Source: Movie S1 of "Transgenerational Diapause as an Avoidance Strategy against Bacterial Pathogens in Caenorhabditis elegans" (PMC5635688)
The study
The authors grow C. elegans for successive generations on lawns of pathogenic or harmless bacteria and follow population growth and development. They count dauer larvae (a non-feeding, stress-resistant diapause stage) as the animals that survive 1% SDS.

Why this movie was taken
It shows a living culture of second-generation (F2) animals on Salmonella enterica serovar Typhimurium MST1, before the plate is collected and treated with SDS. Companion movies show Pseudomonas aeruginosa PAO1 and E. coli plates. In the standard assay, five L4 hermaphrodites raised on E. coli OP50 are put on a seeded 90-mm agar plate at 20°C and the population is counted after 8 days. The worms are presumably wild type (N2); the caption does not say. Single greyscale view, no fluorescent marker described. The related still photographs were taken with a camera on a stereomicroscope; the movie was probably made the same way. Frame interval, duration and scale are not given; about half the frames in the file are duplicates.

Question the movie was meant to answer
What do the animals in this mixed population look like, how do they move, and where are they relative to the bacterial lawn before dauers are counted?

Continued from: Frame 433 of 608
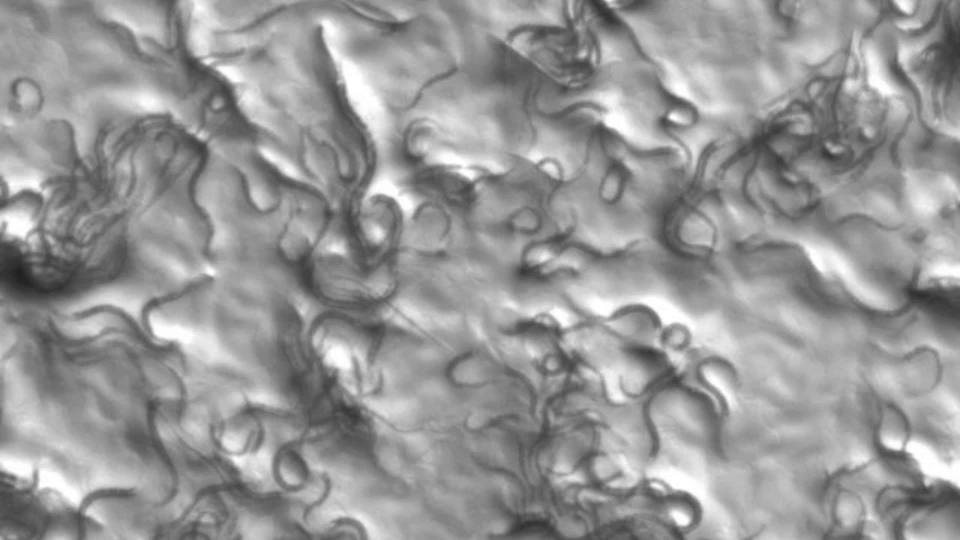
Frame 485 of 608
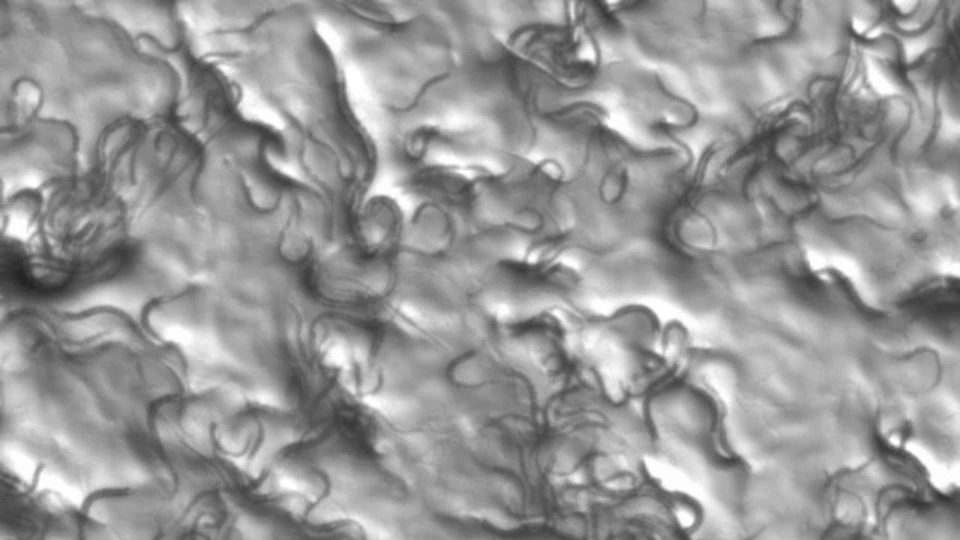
Several animals now undo their bends and slide along neighbours, so contact guides movement here without trapping them. Beside the lower-centre cluster, the arched slender worm drives its lower end outward early while its upper hook opens and fades. The adjacent worm then lengthens along nearly the same curve, leaving the two flank to flank. Propagated bends would produce this sliding, with the shared water film probably keeping the pair aligned. Above them, a small closed ring opens late into a tall loop, and farther up a slender worm draws its extended end back into its group. At lower left, another coil unwinds early and merges into the strand.

At the right edge, the hooked neighbour and the large worm separate late, after the neighbour has bent more sharply at its upper end. Their prolonged contact was therefore not permanent adhesion, although a delayed touch response cannot be told from spontaneous withdrawal.

At upper left, slender worms loop out of the strand while a limb below draws back. The strands still persist through this exchange of postures, which does not identify dauers.

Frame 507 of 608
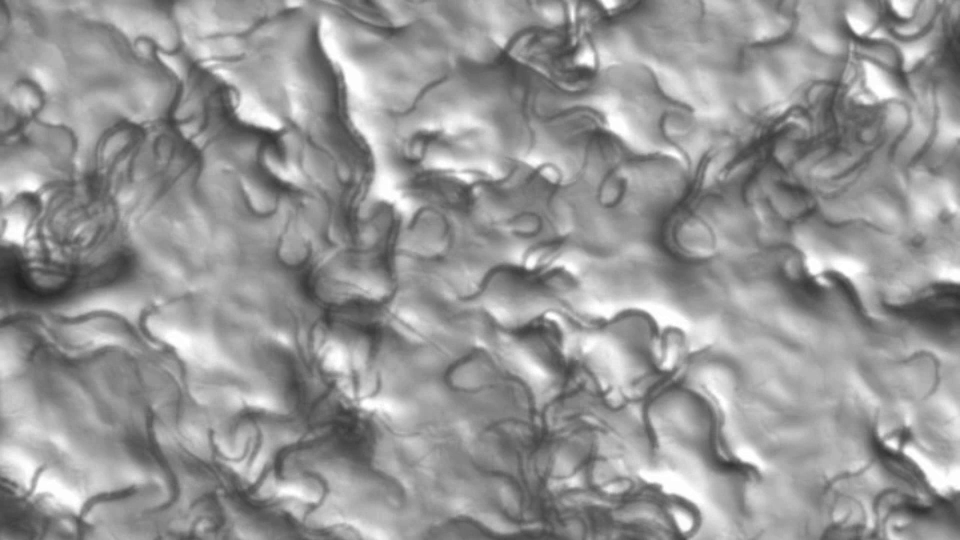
Several worms replace tight bends with shallower ones. At the lower end of the thick worm in the central strand, just above the ring of bodies at the strand's foot, a coiled worm opens quickly: the inner limb of its loop fades early, then the remaining arch narrows and flattens until one long limb runs down into that ring's right wall. Relaxing the contracted side while the body slides along its own track would produce this, although the inner limb may instead have belonged to the overlapping thick worm. The ring itself persists, so uncoiling at its edge does not disperse the group.

To the right of the strand, a slender worm pushes one end out of the small central group. The end emerges midway through the interval and lengthens steadily into a shallow S, as expected of propagated bends, though head and tail remain unresolved. Near the right edge, the neighbour folds its upper end into a small loop while the large worm's near end creeps back, narrowing the gap between them. The main strands persist.

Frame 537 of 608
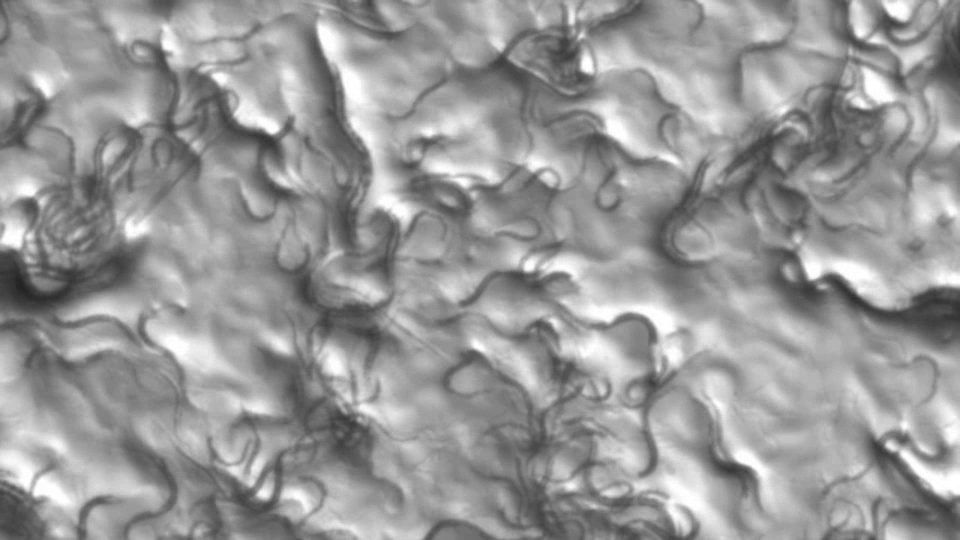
The large worm and its neighbour meet again, so their separation was temporary. The large worm's near end advances early, reaches the neighbour's lower end about midway, and the two then run together as one smooth trough. As contact forms, a thin end extends from the neighbour's looped upper part to the tangle's underside and stays there. In other work, touch to the rear excites PLM neurons and promotes forward movement through AVB interneurons and B-type motor neurons. That could explain this extension, but head and tail are unresolved, and the thin end may belong to a slender worm from the tangle.

Beside the lower-centre cluster, the arch's left limb lengthens downward and hooks inward while the crest joining it to the right limb fades. I now suspect the arch combined two overlapping animals. At upper left, a coil opens, and at lower left a slender worm curls its lower end. The main strands persist.

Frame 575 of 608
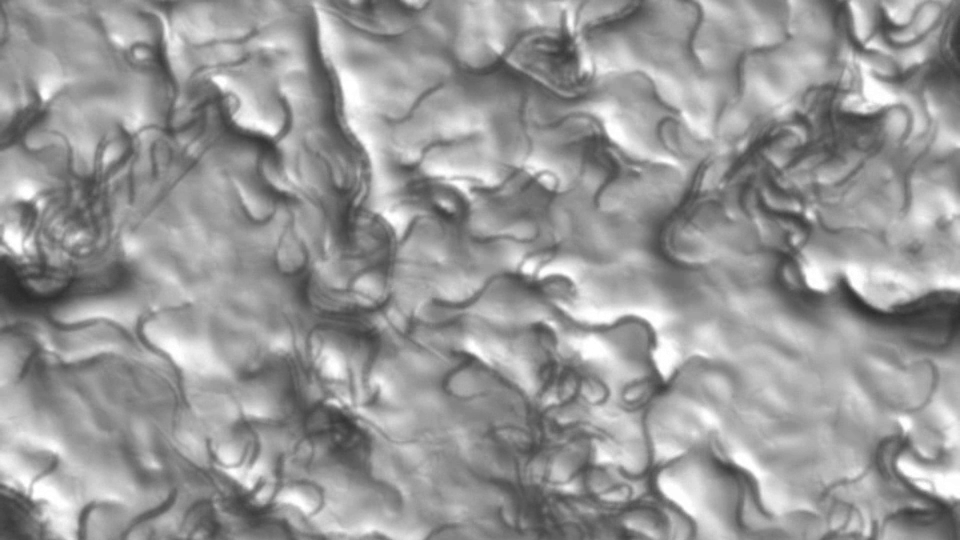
The large worm and its neighbour part again late in the interval. While they are still in contact, the large worm's tapered tip shows as a kink that slides along the neighbour's back toward its loop, so the large animal is advancing over the other. The tip then lifts, and in the last few frames it turns up and a gap opens behind it. One-sided muscle contraction strong enough to break the film bridge could do this, or the neighbour may pull away. At the neighbour's loop, a dark, S-shaped body emerges from the tangle, so the thin connection I described earlier probably belonged to a tangle worm.

Lower down, a thick worm gradually slides along its own track, withdrawing its upper end, while the slender limb to its left unhooks and extends downward. The worm at the lower right edge replaces its small loop with a broader hook.

At upper centre, a small closed loop opens into a shallow S, and other slender worms extend from nearby coils. The main strands persist, with no net dispersal, and these postures still cannot identify dauers.

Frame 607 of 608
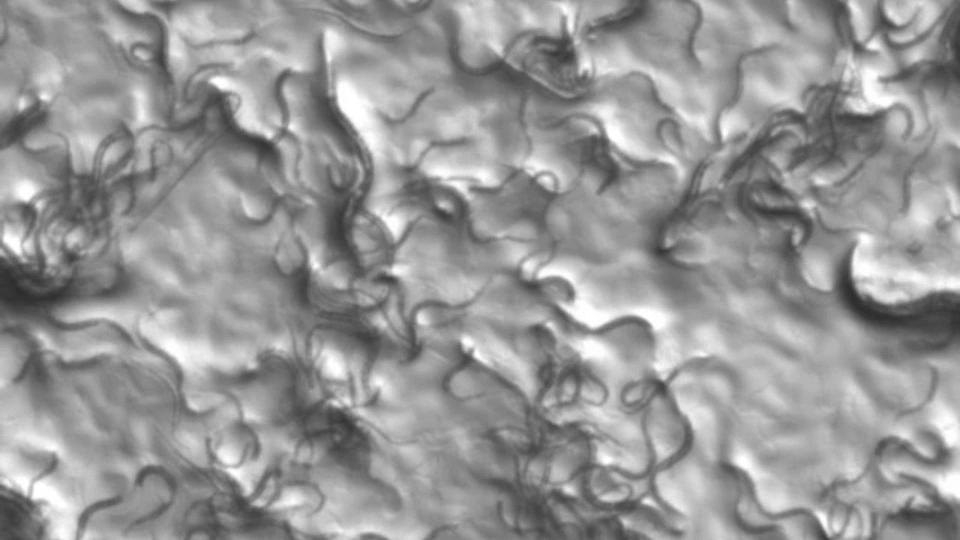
The large worm at the right edge deepens its turn: its near end lifts quickly at first, then keeps rising until the front forms a steep hook. Sustained one-sided muscle contraction fits this better than a pull from the neighbour, because the bend keeps growing after the gap has opened.

Lower down, a slender body and the thick worm first meet at a peak, probably joined by water film. About midway the slender body breaks away, extends upward to the small loop and bows outward, while the thick worm continues down its own track. In the central strand, a thick worm likewise draws its upper end downward. Below the ring at the foot of that strand, a slender worm slides out of the central group toward the strand and bends its leading end down beside another body. At lower left, another curls into a hook.

Large and slender animals thus remain mobile to the end, while the main strands persist. Neither posture nor vigour identifies dauers. No lawn edge ever enters the view, as expected if bacteria cover the plate, so the film cannot show whether any worms avoid the lawn or how much food is left.

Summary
This crowded second-generation *C. elegans* population on Salmonella moves by alternating dorsal and ventral body-wall muscle contraction, which sends bends along the body against a thin water film. No time scale is given, so times are frame numbers. Slender worms, probably mostly larvae, lie among fewer thick ones, probably adults (frame 1). Deep curls form and relax from frames 35 to 133. Around frames 133-221, a large worm and at least two narrower neighbours slide past one another in different directions and lie aligned, until the large worm steers away by 259. It meets a tangle and withdraws, probably by reversing, uncovering a narrower body nested beneath it (297-327). A thick worm, probably the same one, returns by 433, and contacts with that neighbour form and break until 575; at the end it bends into a steep hook. Slender worms meanwhile coil, uncoil and leave groups, while the main strands persist. In other work, low food and high pheromone lower TGF-β and insulin signalling and favour dauer; the movie shows none of this directly.

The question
The movie answers the question partly. Appearance is clear: a dense, mixed-size population, mostly slender, often clustered (frames 1, 173, 327, 485 and 607). Movement is also clear: large and slender animals crawl, bend deeply, pause and pass through clusters without net dispersal (35-69, 259-327, 391 and 485-607). Position relative to the bacteria is only inferred: no lawn edge enters the view, and a closely related protocol spreads the lawn over the whole plate [PMC7512553], so the animals are probably on it, but remaining food cannot be judged. Dauers cannot be identified: thinness is shared with other larvae, dauers themselves may be either quiescent or highly mobile [PMC9749223], and mouth closure and cuticle structure are not resolved. The companion *Pseudomonas* and *E. coli* movies also show mobile thick and slender worms, but more separate, with no comparable tangles. Each is one field of unstated scale and different lighting, so the difference cannot be attributed to Salmonella. SDS survival is still needed to count dauers.

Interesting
1. Clusters outlast the movements of individual members (69, 259, 391, 607). This could reflect crowding with local oxygen depletion, which makes even N2 form patterns on food at high density [PMC7202895], or food shortage or capillary adhesion. I am confident of persistence but unsure of cause. Track fluorescently marked worms while varying food, oxygen and surface wetness, and compare dead worms and *npr-1* mutants.

2. The large worm's contacts have different outcomes: probable withdrawal from the tangle (297-327), but prolonged contact with its neighbour (433, ending by 485). Touch responses may depend on body site or habituate in crowds, or the film may hold worms together. Confidence is low because head and tail are unresolved. Deliver controlled touches at different densities, using *mec-4* mutants and calcium imaging of touch neurons.

3. Neighbouring bodies briefly nest with matching curves (173-221). This could be contact-driven gait synchrony or passive alignment by the film. Confidence is moderate for alignment and low for synchrony. Measure bending phase at higher magnification as film thickness changes, and compare pairs with an immobilised partner.

